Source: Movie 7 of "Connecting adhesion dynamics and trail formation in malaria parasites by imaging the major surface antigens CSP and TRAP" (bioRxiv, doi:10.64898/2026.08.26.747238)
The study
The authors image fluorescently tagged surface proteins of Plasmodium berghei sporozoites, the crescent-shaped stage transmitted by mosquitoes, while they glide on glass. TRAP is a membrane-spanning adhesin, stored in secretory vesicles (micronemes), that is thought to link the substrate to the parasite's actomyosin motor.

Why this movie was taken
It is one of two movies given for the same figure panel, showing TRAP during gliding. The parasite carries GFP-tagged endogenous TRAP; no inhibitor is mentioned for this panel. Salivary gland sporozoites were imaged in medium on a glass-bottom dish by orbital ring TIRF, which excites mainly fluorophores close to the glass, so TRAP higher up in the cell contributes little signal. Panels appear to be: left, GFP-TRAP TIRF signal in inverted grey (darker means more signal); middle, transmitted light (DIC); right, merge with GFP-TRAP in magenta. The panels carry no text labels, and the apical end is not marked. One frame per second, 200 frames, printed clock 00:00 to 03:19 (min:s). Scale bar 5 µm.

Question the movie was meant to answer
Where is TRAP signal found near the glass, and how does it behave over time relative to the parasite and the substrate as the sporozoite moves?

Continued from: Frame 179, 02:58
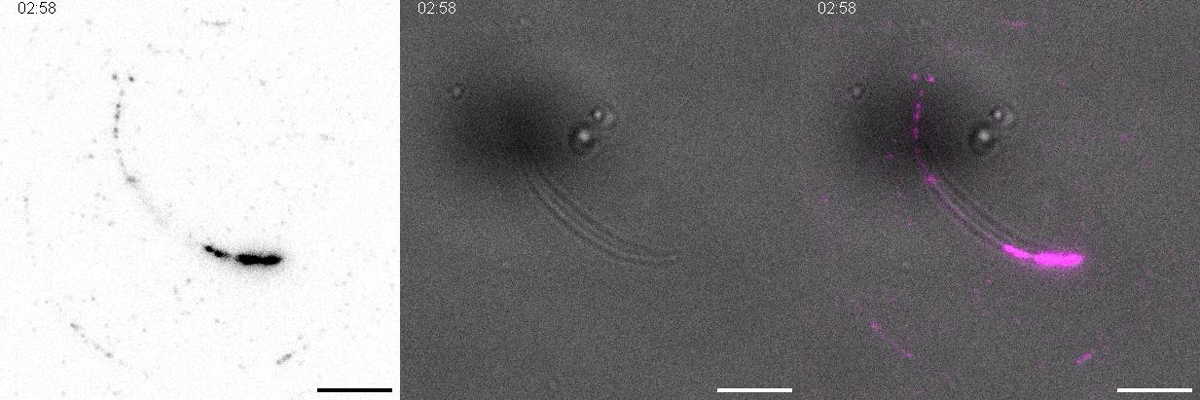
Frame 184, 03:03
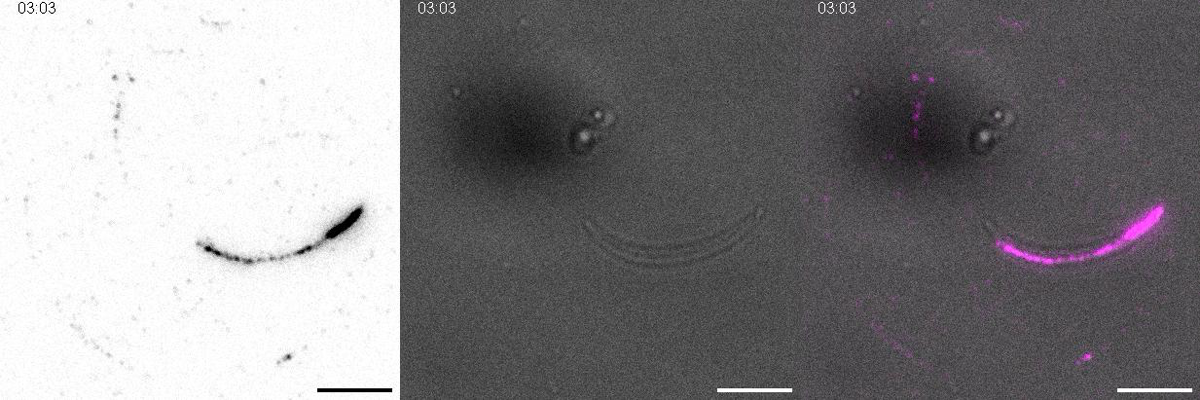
The sporozoite flattens until TRAP lines almost its entire length, and glides on by sliding that contact over the glass. At 02:59 the rear of the front patch separates while a dense patch of about 3 µm rides on at the tip. The dense bead behind it stays on the same spot through 03:03 as the tip advances about 6.5 µm, so glass-bound TRAP again passes rearward relative to the cell.

A diffuse rear spot instead travels with the cell, again about 8.7 µm behind the tip, and merges with the fixed bead around 03:01. Its return after complete detachment means that its place is set by the cell. Cell shape or membrane organisation could set a preferred contact site there, or a rear store of TRAP inside the cell could come back into view as the body settles.

By 03:03 weak beads bridge the middle, so its earlier gap was not permanent; closer membrane, retained contacts or both could fill it. The tip drops to about 0.8 µm/s at 03:00, then regains about 1.6 µm/s as contact lengthens, so extensive TRAP contact need not act as a brake.

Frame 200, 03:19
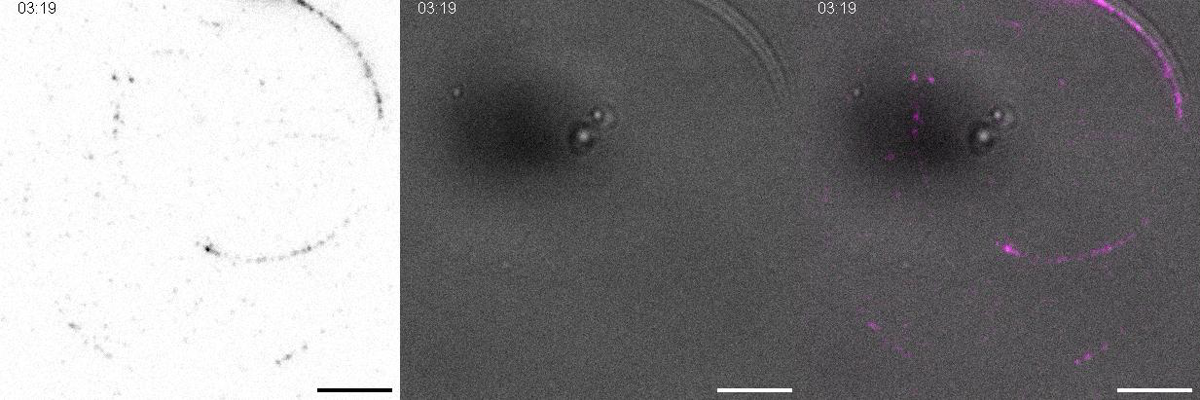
The sporozoite loses its full-length contact but keeps gliding, leaving the movie's clearest TRAP footprint. By 03:06 the middle gap has reopened, and the front edge of the rear pool stays about 9 µm behind the tip to 03:11, so this TRAP is again positioned by the cell. A fixed, beaded trail of roughly 11 µm persists after the tail leaves, closely matching the 03:03 contact. Its two strongest parts lie where the dense front patch slowed at about 02:56 and 03:00, so body contact and front dwell time cannot be separated here. Beyond it, the dense front patch passes faster and leaves little.

The tip slows to about 0.5-0.8 µm/s at 03:09-03:10, then exceeds 1.5 µm/s by 03:12. TRAP from the slow front contact stays on the glass while a dense patch rides on; it lies mid-body at 03:14 and at the departing tail by 03:19. Glass-bound TRAP thus again passes the whole rear of the cell, consistent with motor-driven translocation, though probably some is already shed. The tip has left the field by 03:19, so its final contact cannot be judged.

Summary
The sporozoite probably glides by secreting TRAP at its apex, binding it to glass and driving it rearward with its actomyosin motor. TIRF shows close TRAP, not secretion or force. From 00:00 to about 00:56 the parasite runs around a roughly 23 µm circle in fast and slow phases (about 0.5-2.5 µm/s). A dense TRAP patch usually rides at the tip, while TRAP behind it stays on the glass, passes under the body and partly remains as trail. From 00:57 the cell repeatedly loosens its grip. It lifts, then runs round a tighter circle at up to 2.6 µm/s with its rear off the glass (01:04-01:07). It loses almost all TRAP contact and stalls at 01:22, glides briefly at 01:36-01:39, then swings around its tail. It flips, turns the opposite way from 02:04 and slides over its contact until only the tail holds (02:11). It rears and pivots (02:12-02:37), then flattens and resumes its original turning direction by 02:41. TRAP lines almost the whole body at 03:03; the cell leaves a long footprint and is exiting the field at 03:19.

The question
Partly answered. TRAP near the glass concentrates in the front 3 µm, often with a second pool beneath the rear, starting about 9 µm behind the tip, and little in the middle (00:00, 00:21), but its pattern changes with cell contact (00:53, 02:08, 03:03). It behaves in three ways: a front patch and some rear puncta travel with the cell; some TRAP stays on the glass and so moves rearward relative to the cell (00:22-00:27, 00:41-00:48, 02:08-02:11, 02:59-03:03, 03:11-03:19); and some remains as fading trail (00:53, 03:19). The movie cannot separate secretion from membrane approaching the glass, surface from micronemal TRAP, or motor-coupled from already shed TRAP. It is one cell, without force measurement or inhibitor.

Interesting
1. A TRAP pool recurs about 8.7-9 µm behind the tip, even after complete detachment. It may be a contact zone set by curvature, or TRAP stored inside the cell; microneme-like signal at both ends has been described for another protein (PMC4948853). Sure that it recurs, unsure why. Test by imaging surface-stained and total TRAP with a membrane marker across many cells.

2. Turning direction reverses when the cell lands on its other side, and that bout ends within about 8 s in rearing. In other work sporozoites on flat supports move mainly counterclockwise (PMC12884444); the flipped side may engage TRAP poorly. The reversal is clear, the link weak from one event. Compare TRAP contacts, speed and bout length across many flips, with 3D imaging.

3. On the first circle the parasite slows when its tail sits over strong TRAP remnants and speeds up when it clears them. Rear adhesion may brake it, as in traction-force work where falls in peak force preceded speed peaks (PMC12884444). The relation is clear on that lap but absent on the last one. Measure TRAP and traction together.

4. Trails are patchy: the 03:03 contact leaves about 11 µm, whereas slow gliding near 01:01 leaves none. Body contact, front density and dwell time may all matter; unsure. TRAP falls as the tail leaves, but later fading is probably largely bleaching, since old stationary puncta fade too. Test with contact-distance imaging, cleavage-resistant TRAP and varied exposure.

